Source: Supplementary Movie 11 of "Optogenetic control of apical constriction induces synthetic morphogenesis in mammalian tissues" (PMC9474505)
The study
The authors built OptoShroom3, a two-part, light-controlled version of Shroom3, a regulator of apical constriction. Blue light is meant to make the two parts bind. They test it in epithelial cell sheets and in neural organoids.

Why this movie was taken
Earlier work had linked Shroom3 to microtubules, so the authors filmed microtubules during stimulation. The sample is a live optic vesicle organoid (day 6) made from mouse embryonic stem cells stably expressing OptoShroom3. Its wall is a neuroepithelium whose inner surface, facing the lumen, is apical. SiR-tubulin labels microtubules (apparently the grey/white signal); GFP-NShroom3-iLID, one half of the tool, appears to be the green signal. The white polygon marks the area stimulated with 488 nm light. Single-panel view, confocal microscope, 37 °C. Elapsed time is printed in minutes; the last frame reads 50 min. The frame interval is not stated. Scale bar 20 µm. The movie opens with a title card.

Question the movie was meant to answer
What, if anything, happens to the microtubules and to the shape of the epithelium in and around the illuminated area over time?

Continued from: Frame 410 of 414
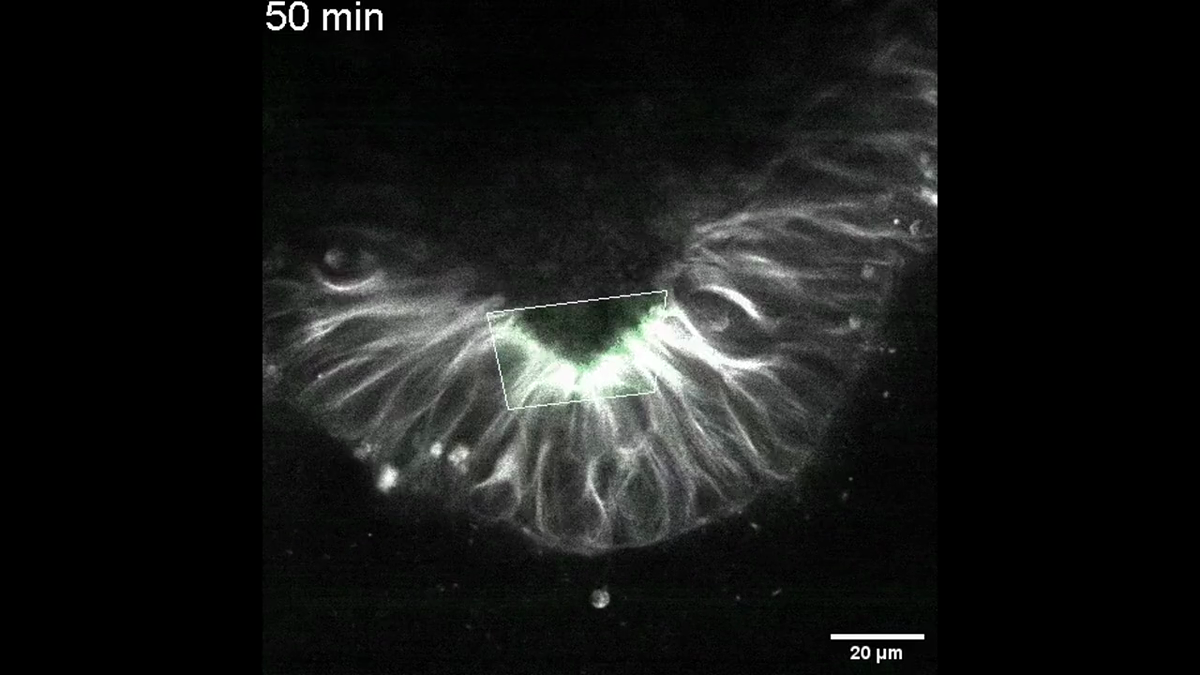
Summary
The organoid wall is a neuroepithelium whose progenitors keep microtubule bundles running from the lumen to the basal surface. OptoShroom3 is designed so that blue light brings its halves together and, probably through Rho kinase and myosin II, contracts the apices; a cell conserving volume should then lengthen. Before light (0–15 min), the already bent wall stayed about 36 µm thick at the fold and the lumen kept its width while single cells remodelled microtubules. At 20 min, the first illuminated time point, the wall had gained little beyond drift, but apical tissue on both flanks had shifted 2–3 µm toward the fold and the lumen had narrowed by about 6 µm. From 20 to 30 min the lit apical surface advanced about 3 µm into the lumen. It gained about 1 µm more by 35 min and then held, leaving a wall of about 41–42 µm; after 40 min the base of the fold moved inward by about 1.3 µm. GFP-NShroom3-iLID came to mark a rim along part of the lit lumen. Microtubules remained apicobasal, with a brighter apical band. The later returns to 0 min were replays, so they show neither recovery nor independent repeats.

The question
The movie answers it partly. The illuminated epithelium thickens by roughly 5 µm, mostly through apical advance, and the gain survives comparison with an outside particle and matrix specks (15 min, frame 375; 40 min, frame 290; 50 min, frame 410). Adjacent unlit apical tissue shifts toward the fold more than its basal side does, consistent with transmitted apical tension, although the largest step falls at the switch to illumination, where a change of plane is possible. Microtubules are not visibly dismantled; they stay aligned with the lengthening cells. Their apical brightening cannot be read as more polymer or crowding: it jumps at the first lit time point with a step at the polygon's edge, much of it is saturated, and unlit flanks also brighten by 35–45% over the movie. Similar rearrangements occur outside the polygon and before light, so no microtubule change can be assigned to Shroom3. Constriction is unmeasured, and this is one organoid without a no-partner light control.

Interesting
First, probable mitotic spindles appear in several places: at the fold before light (0–5 min), at the fold just below the polygon (20–35 min), and on each unlit flank (25 min and 35–50 min), with neighbours' bundles bowing around some of the rounded cells. Division therefore seems to continue with and without light; whether transmitted tension alters its frequency or duration is only a guess. A chromatin reporter and matched unlit organoids would test this.

Second, thickening levels off within about 15–20 minutes of the polygon appearing. I am fairly sure of the plateau, not its cause: tissue resistance, or saturation or decline of recruitment. Imaging the partner half and phosphorylated myosin, then cutting the apical surface with a laser, would separate these.

Third, a basal tubulin cap persists beside the fold from 10 to 50 min, on the apical side of what is probably a nucleus. Its persistence is clear; its role is not. It could anchor or move the nucleus. Nuclear and centrosome markers, with local microtubule disruption, would show whether the nucleus then shifts.

